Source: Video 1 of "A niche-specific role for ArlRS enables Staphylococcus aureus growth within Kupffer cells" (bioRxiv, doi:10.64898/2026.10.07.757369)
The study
The authors infect mice through a vein with S. aureus and image the liver of the living, anaesthetised animal by spinning-disk intravital microscopy. They ask how the bacteria interact with Kupffer cells, the resident macrophages of the liver sinusoids (small blood vessels), and whether bacterial two-component sensing systems matter.

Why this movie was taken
It is part of the basic description, with wildtype bacteria (strain MW2). Mouse strain is not stated for this movie. Single panel, 40× magnification, after an opening title card. White: vessel lining (CD31 AF647). Magenta: Kupffer cells (TIM-4 BV421). Green: S. aureus (GFP). The recording covers 20 min; 5×10^7 CFU were injected intravenously at 1 min. The methods say the 40× video was AI-denoised for display. No clock or scale bar is visible in the frames supplied; frame interval is not given, and many frames in the file are repeats.

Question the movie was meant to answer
What happens to the bacteria in the liver vessels after injection, where are they seen over time, and what do the Kupffer cells do?

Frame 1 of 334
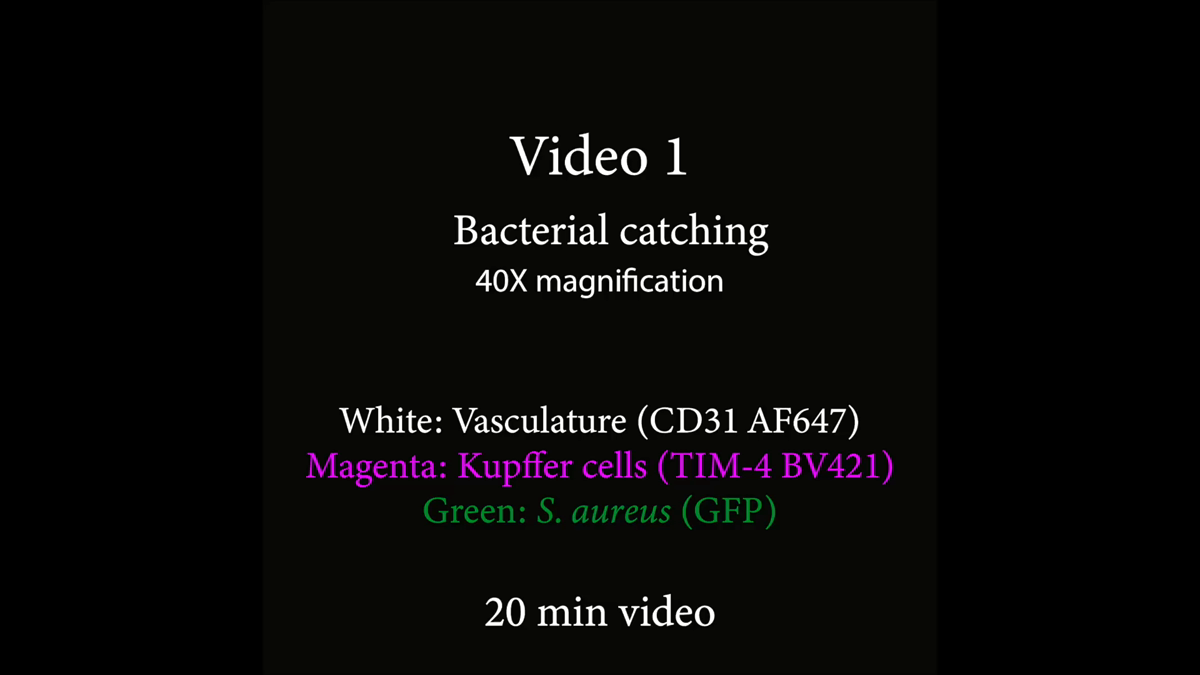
The system is the liver's blood filter. Sinusoids, narrow vessels lined by thin, fenestrated endothelium, carry slow blood between plates of hepatocytes, and Kupffer cells sit inside them, anchored to the wall with their bodies and processes exposed to the flow. In other mouse studies, these macrophages take most intravenous S. aureus out of the blood within minutes. Slow flow gives passing cocci time to touch them, and receptors bind the bacteria directly (CRIg, for instance, recognises lipoteichoic acid) or through complement. Engulfment and phagosome acidification follow, although some S. aureus can survive inside.

The experiment tests that capture step with wildtype MW2 delivered into the blood at 1 min. CD31 marks the endothelium, TIM-4 the resident Kupffer cells, and GFP the bacteria. If Kupffer cells do the catching, GFP spots should stop abruptly on TIM-4-positive cells and stay there; sticking to bare endothelium would instead appear along CD31 away from them. GFP overlapping TIM-4 would show association, but could not by itself separate surface binding from uptake, or live bacteria from dead.

This frame is only the title card, so no tissue is visible and the liver's starting state cannot yet be judged. Its heading, "Bacterial catching", is the authors' description, still to be checked against the cells.

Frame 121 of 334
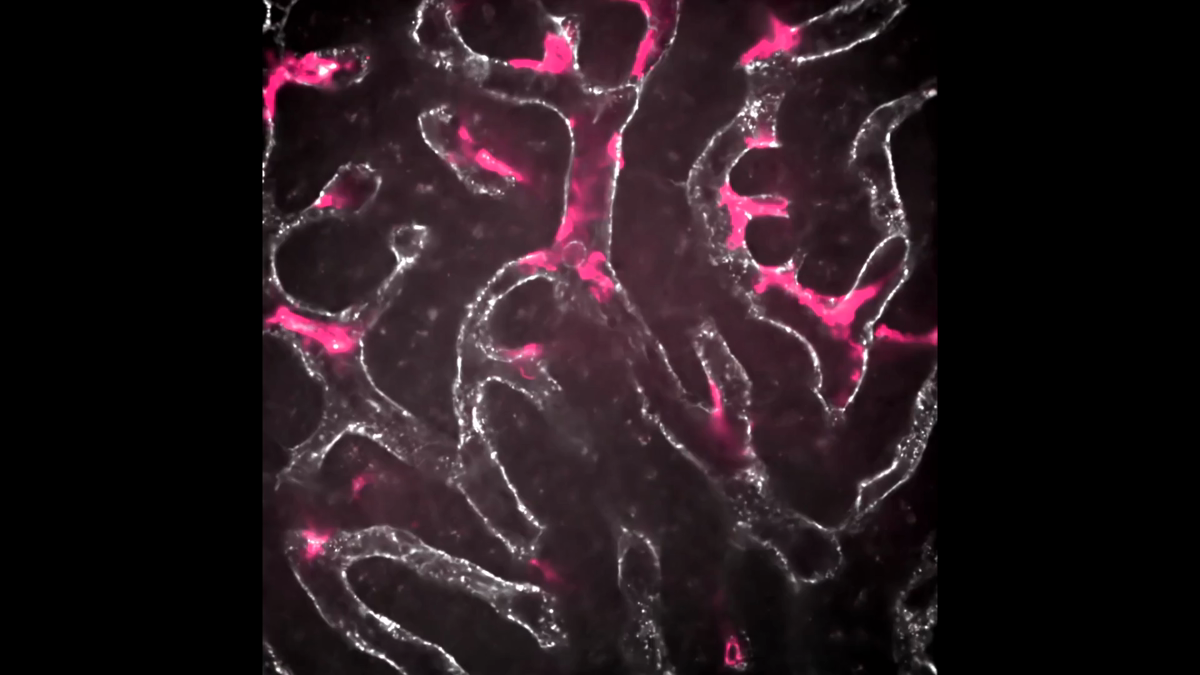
The liver filter is at its starting state, with Kupffer cells in place and no GFP-positive bacteria distinguishable on them, on the endothelium or in the lumen. This is the first tissue image after the title, so if the recording opens here it precedes the 1 min injection. It gives a baseline: discrete GFP spots appearing later can be read as arriving bacteria.

CD31 outlines branching sinusoids around unlabelled plates, presumably hepatocytes. The TIM-4-positive cells are unevenly spread: several sit at vessel junctions or bends, and some stretch along the wall or across much of the lumen, while long stretches of endothelium have none in this optical plane. Their branched bodies probably place receptor-bearing membrane directly in the blood's path, so a few cells could sample much of the flow. The bare stretches serve as an internal comparison: if capture depends on Kupffer cells, bacteria should pass them and stop on TIM-4-positive surfaces.

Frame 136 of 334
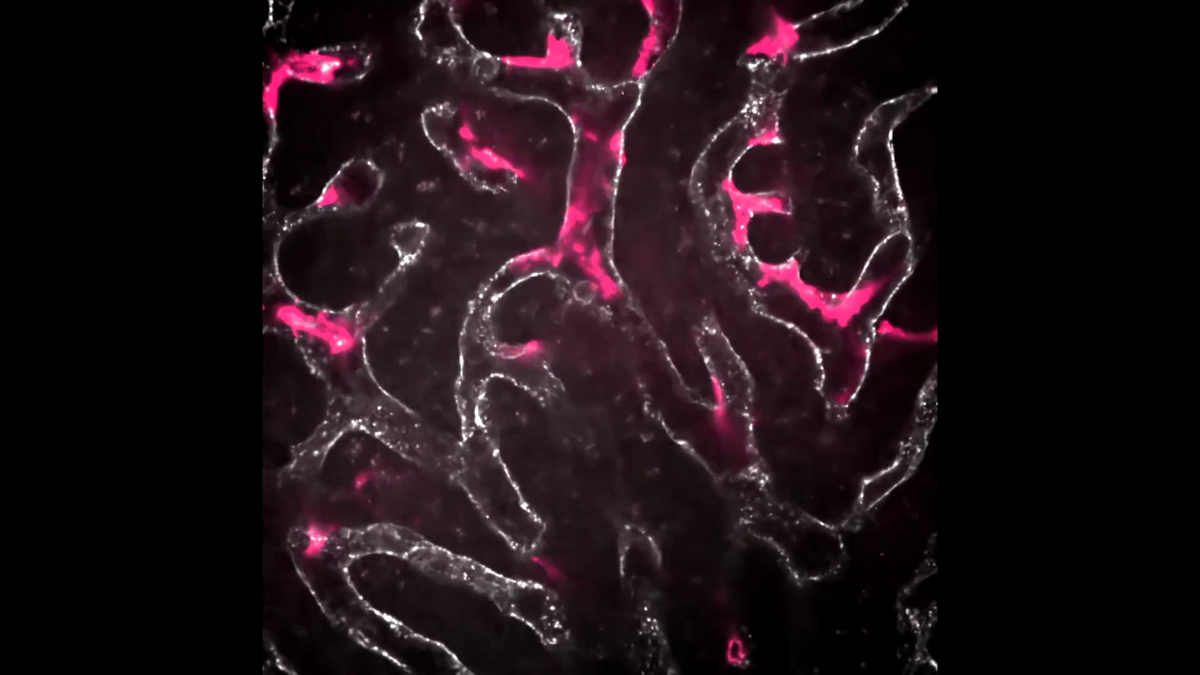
The liver is still in its pre-capture state: no GFP-positive cocci are distinguishable on Kupffer cells, on endothelium or in the lumen, so what changes here cannot yet be attributed to bacteria.

The Kupffer cells stay anchored but are not static. At the central sinusoid junction, a rounded cell with a faint CD31-positive rim first sits between two TIM-4-positive lobes, then moves gradually past them into the adjoining vessel. It is probably a leukocyte, since many carry CD31, and its slow passage suggests crawling or squeezing past rather than free flow. As it leaves, the TIM-4-positive lobes look more continuous across the gap. The macrophage may be a flexible obstacle that yields to passing cells and then spreads back, keeping its receptor-bearing surface in the bloodstream. Small focus shifts could account for some of the reshaping, especially where other processes fade, so I would not call this macrophage activation.

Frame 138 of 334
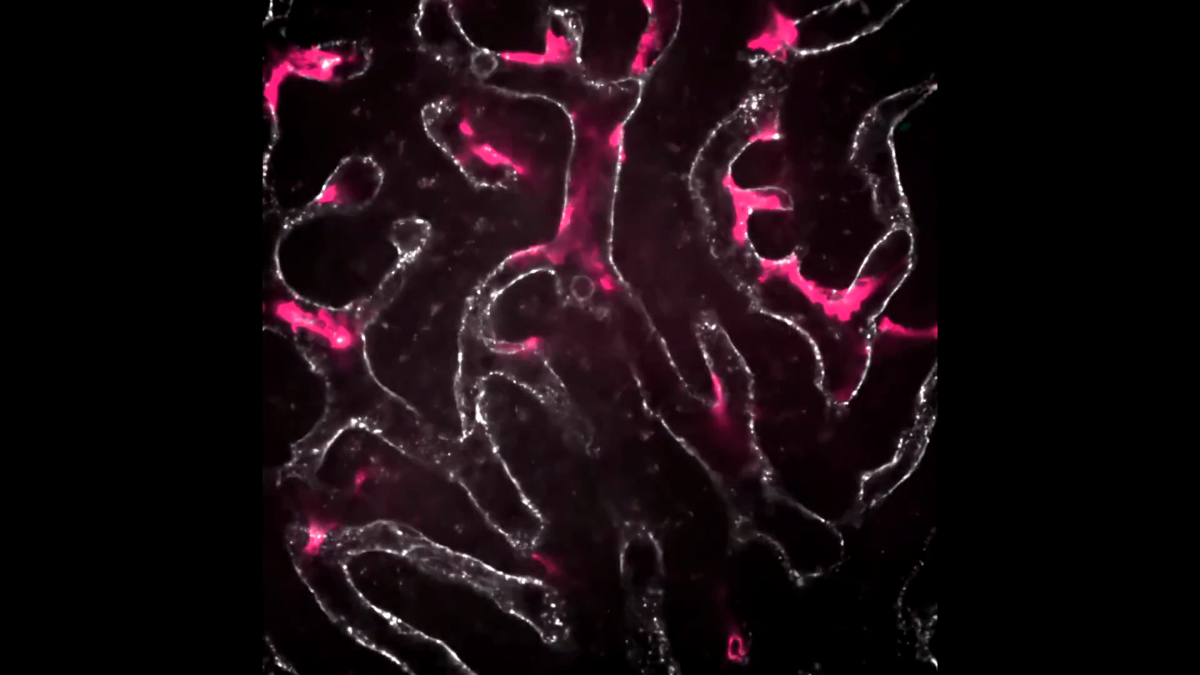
The liver may be receiving its first visible bacteria. A faint GFP spot appears beside the wall of the sinusoid nearest the right edge of the field, where none was distinguishable before. It lies away from any TIM-4-positive cell in this plane, so it could be a coccus in transit or in a vessel slightly out of focus. One dim appearance is not capture; it would have to stay in place, and on a Kupffer cell, to count.

The Kupffer cells keep their positions. The central cell's TIM-4-positive lobes look thinner, but endothelial outlines change across the whole field at the same step, so the optical plane has probably shifted. This weakens my earlier idea that the macrophage yields and spreads back.

The rounded, CD31-rimmed cell stays at the central junction, and a similar one sits in a vessel above and to its left. Both are probably leukocytes held up against the wall rather than flowing freely.

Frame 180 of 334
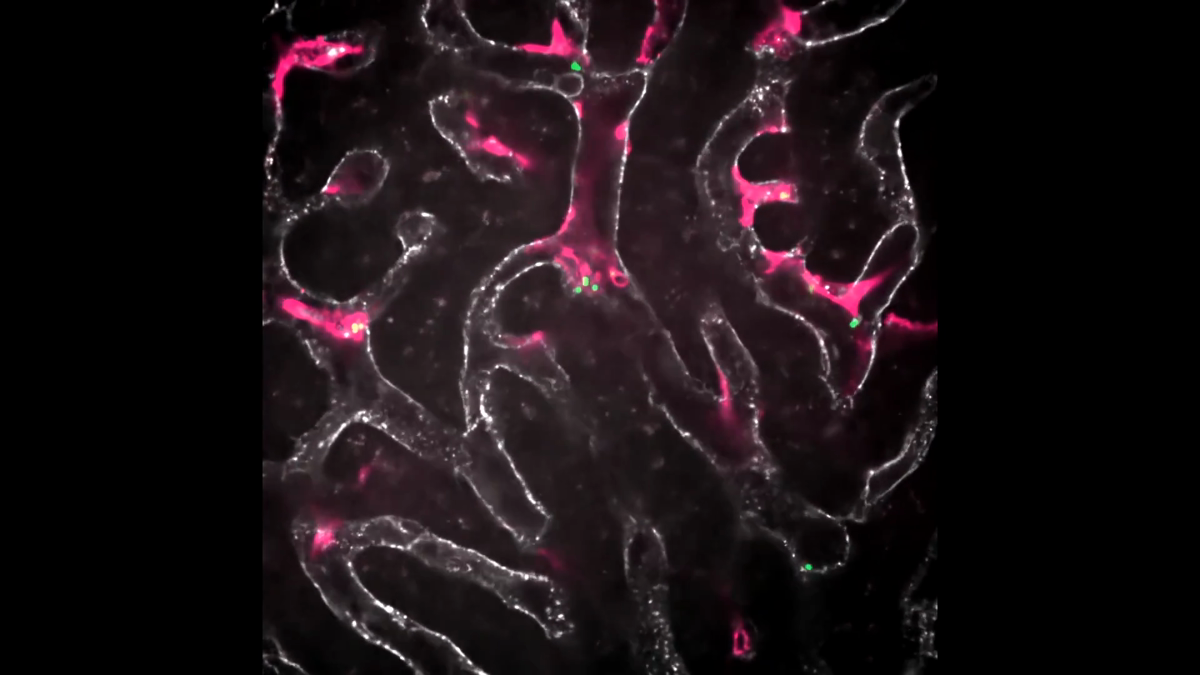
The Kupffer cells are now catching S. aureus and wrapping membrane around it. GFP spots appear on the central, left and right cells early in the interval, about a minute after injection if the images span the 20 min evenly, and most stay. On the lower right, a cluster stops just off a Kupffer cell, TIM-4-positive membrane surrounds it in under a minute, then draws it to the body over about two more as the spot shrinks and dims. A neighbouring cell's arm covers a spot at its tip. This looks like phagocytosis, probably receptor binding followed by actin-driven membrane extension. The dimming could be GFP quenching in an acidifying phagosome or movement out of focus, so it does not show killing.

First contact is not always final. Apparently one cluster moves along the lower right cell from its upper arm to its lower tip in successive images, as if loosely tethered. Another overlaps an upper Kupffer cell briefly, then lies off it beside the upper CD31-rimmed cell, which travels about its own diameter per minute and so is probably crawling. Spots on bare endothelium or in open lumen last a single image, as expected of cocci in flow. At the central cell, new spots collect along the lower margin, and a TIM-4-rimmed cup opens nearby with no GFP in its hollow.

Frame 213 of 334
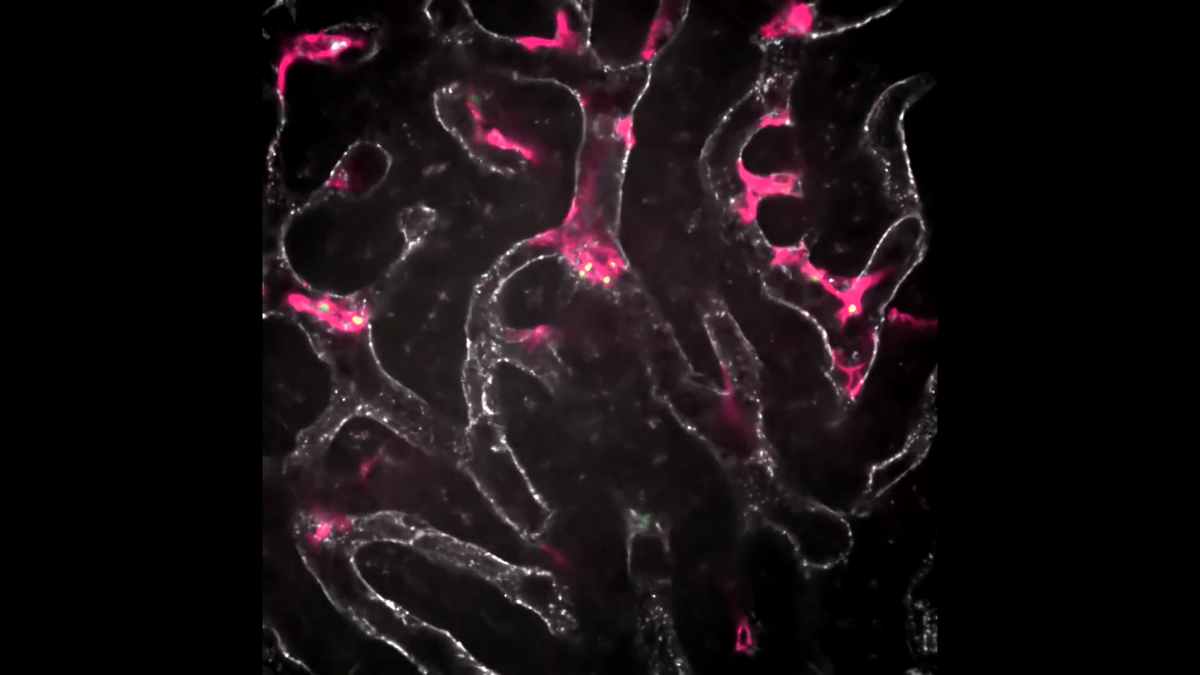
The Kupffer cells move from holding bacteria at their edges to enclosing them. At the central cell, GFP spots that sat along its lower margin end up surrounded by TIM-4-positive membrane, and the lower right cell advances over the cluster beyond its tip. The left cell catches a bacterium at one end; the spot shifts along the cell's lumenal edge over a few images, then stops and overlaps the cell, as if tethered before firm binding. This is probably phagocytosis, though a single plane cannot exclude bacteria lying above or below the cell. Most enclosed spots stay bright, so capture clearly precedes any GFP loss. One in the right cell's middle arm has faded. The cluster drawn into the lower right cell earlier dims, then partly recovers, so dimming can reverse and need not mean quenching or killing.

The central cell's TIM-4-rimmed cup closes without GFP in its hollow; it may be a ruffle or macropinocytic cup.

Contact away from these cells is less secure: the spot on bare endothelium is gone by the next image. Another, held for nearly two minutes beside a CD31-rimmed leukocyte and a Kupffer cell, follows the leukocyte into the wider vessel and is then lost. Whether the two were attached is unclear.

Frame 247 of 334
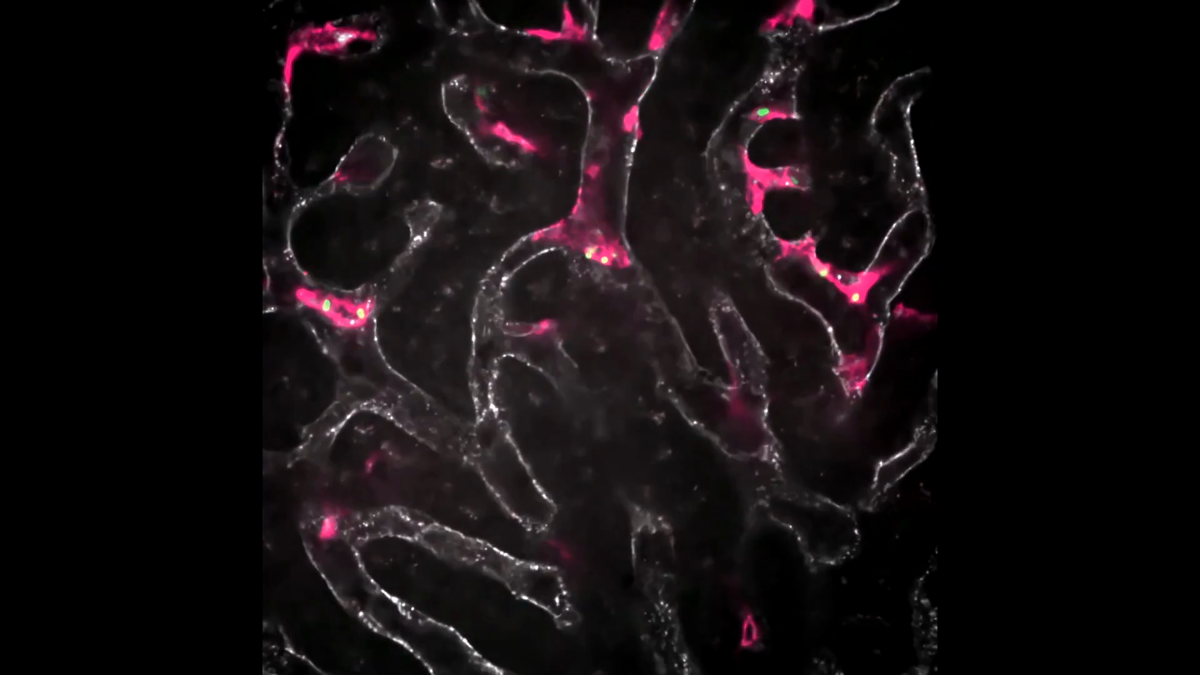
Kupffer cells are still catching bacteria while holding those already taken. Late in the interval, a bright, elongated GFP spot, probably a small clump of cocci, appears abruptly at the tip of the upper right TIM-4-positive process. It stays there as a thin edge of TIM-4 membrane comes to lie beneath and beyond it. So S. aureus still reaches this plane, and the macrophage still has free binding surface. The spot sits on the cell's lumenal side, so this is attachment, perhaps early engulfment.

The left, central and lower right cells keep bright GFP inside TIM-4-positive outlines. The first cluster taken by the lower right cell is bright again, and faint GFP returns in the right cell's middle arm, so both had probably faded at least partly by moving out of focus. The central cell shows fewer distinct spots as it becomes more compact; merging, dimming or focus could explain that.

Away from TIM-4, a bright spot in a lower left sinusoid and a faint one at a narrow sinusoid's end each vanish by the next image. A loose, speckled CD31-positive mass fills the wide vessel above the central cell for under two minutes, and a smaller one gathers beside the lower right cell's first capture. These may be platelets or leukocytes; platelets swarm S. aureus held by mouse Kupffer cells (PMC4389265), but no platelet marker is present.

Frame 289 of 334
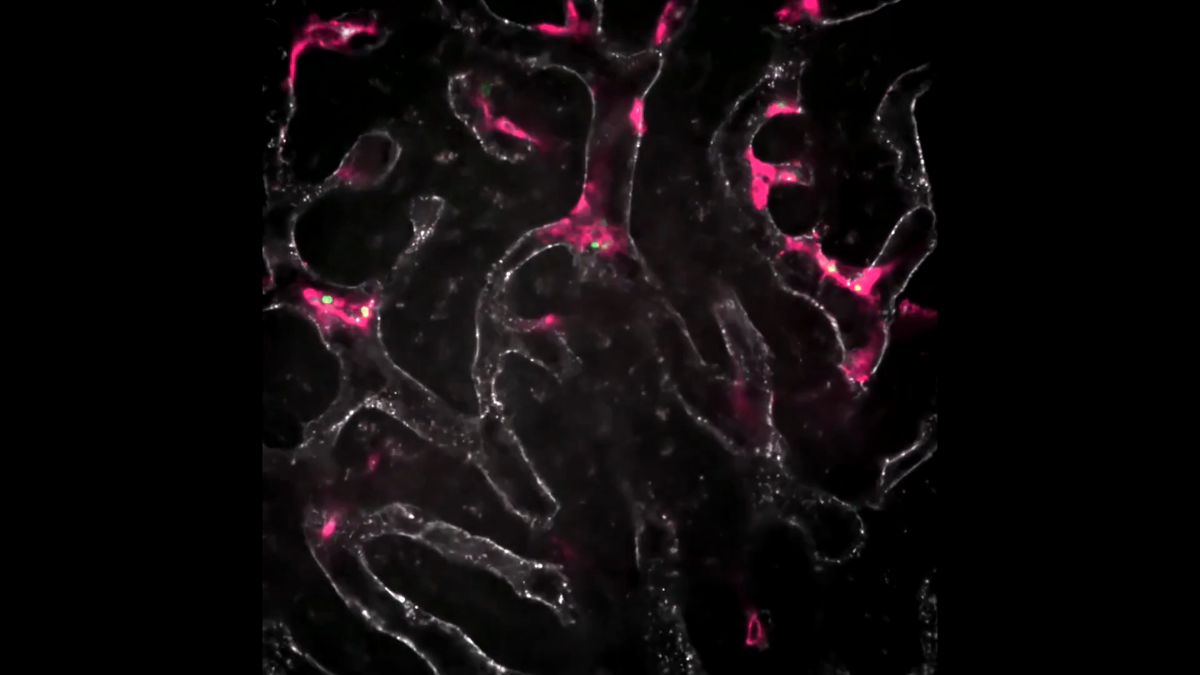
The upper right Kupffer cell now completes the capture begun at its tip, moving the clump of cocci from its surface to apparently inside the cell. TIM-4-positive membrane first thickens beneath the GFP, then covers it within about a minute and a half, and the process broadens around the enclosed clump. This stepwise order fits phagocytosis, probably receptor binding followed by actin-driven cup closure, and supports the early engulfment I suggested. The GFP spot narrows as membrane closes over it, stays bright for some minutes, then becomes faint in the last images. Acidification could quench it, but the final drop comes with a change in endothelial outlines across the whole field, so a shift out of the plane is likelier.

The left and lower right cells keep bright GFP throughout, so dimming is not shared by all captured bacteria. In the central cell, one spot remains bright at the lower edge while fainter spots appear in a more mottled body, perhaps phagosomes at different depths.

No clear new arrest is visible, on Kupffer cells or bare endothelium, so retention and processing now outweigh capture in this plane.

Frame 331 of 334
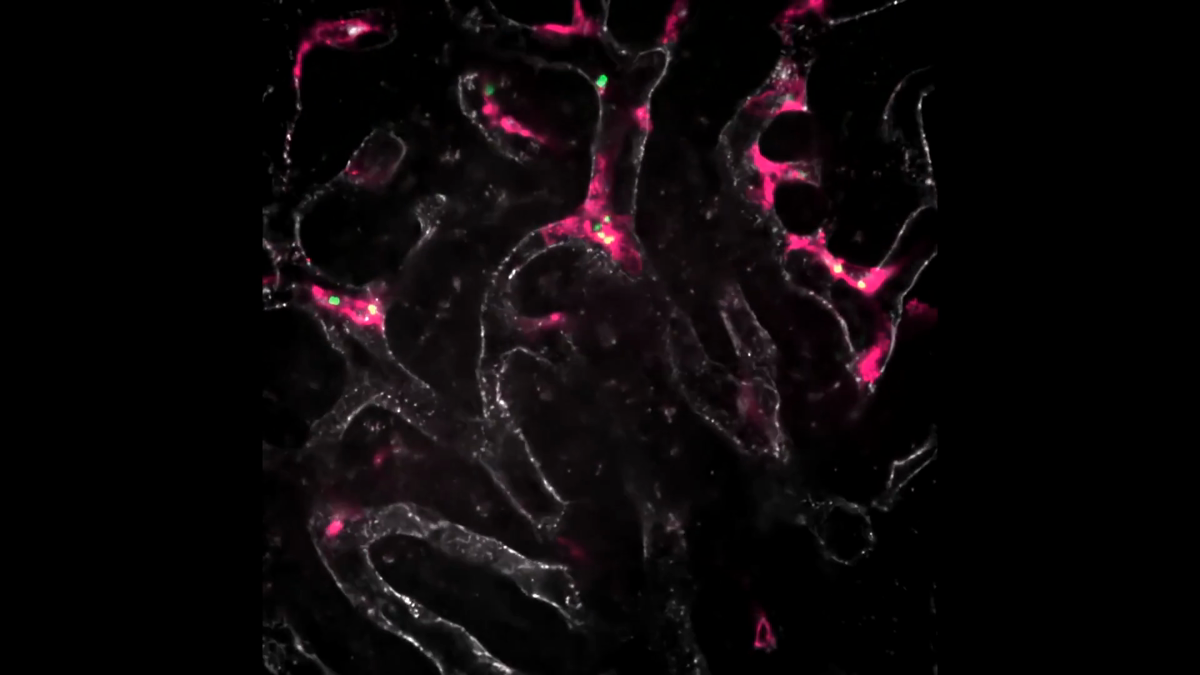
The Kupffer cells keep their captured bacteria while reshaping around them. The central cell gathers TIM-4-positive membrane into a lobe reaching into the adjoining sinusoid, and several GFP spots become distinct within its outline. No arrivals are seen feeding this cluster, so the cell is probably moving phagosomes or bringing them into the plane. Its earlier loss of distinct spots therefore need not mean bacterial destruction. The left and lower right cells also retain bright GFP, and a faint spot at the process of the upper left Kupffer cell brightens.

The upper right cell and the one below it spread thin TIM-4-positive sheets into the lumen, probably actin-driven ruffling that renews their sampling surface. The clump enclosed at the upper right tip does not clearly reappear although the tip stays visible; quenching is possible, but killing is unproven.

In the last two images a bright GFP spot appears on the upper sinusoid wall, beside a small TIM-4-positive fragment that was already there. Bacteria thus still reach this plane late in the recording, but so short a stay cannot show whether this one has arrested, or on which cell.

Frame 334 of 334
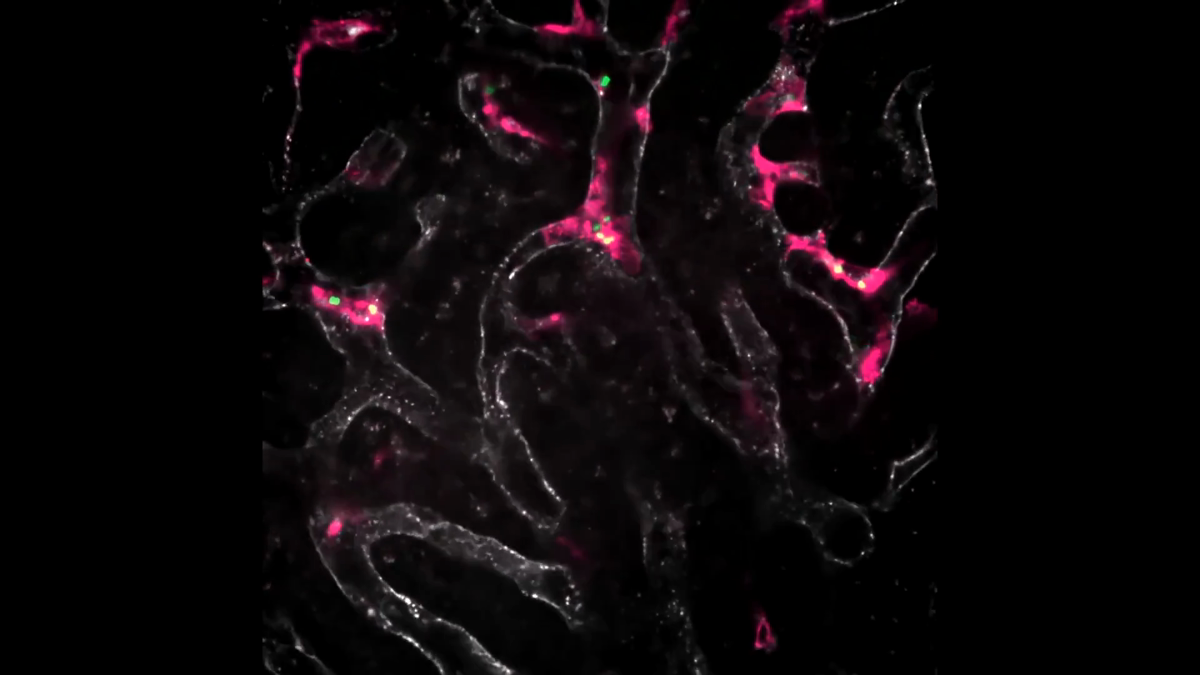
The Kupffer cells hold what they have caught, and the late bacterium on the upper sinusoid wall now looks arrested. Its GFP spot stays through the last frames with only a slight shift, as a coccus or small clump tethered in flow might. A small TIM-4-positive fragment lies beneath it, probably the tip of a process mostly outside the plane, but adhesion to endothelium remains possible. The short dwell, with repeated frames, cannot settle whether it is stable.

The left, central and lower right cells keep bright GFP inside their outlines, and faint GFP persists in the right cell's middle arm. The endothelial outline below the central cell changes while the macrophages hardly move, so a slight focus shift is likelier than vessel remodelling.

Overall, the movie supports rapid capture and apparent engulfment by Kupffer cells, with GFP-positive bacteria retained to the end. It does not show whether those bacteria are killed or survive.

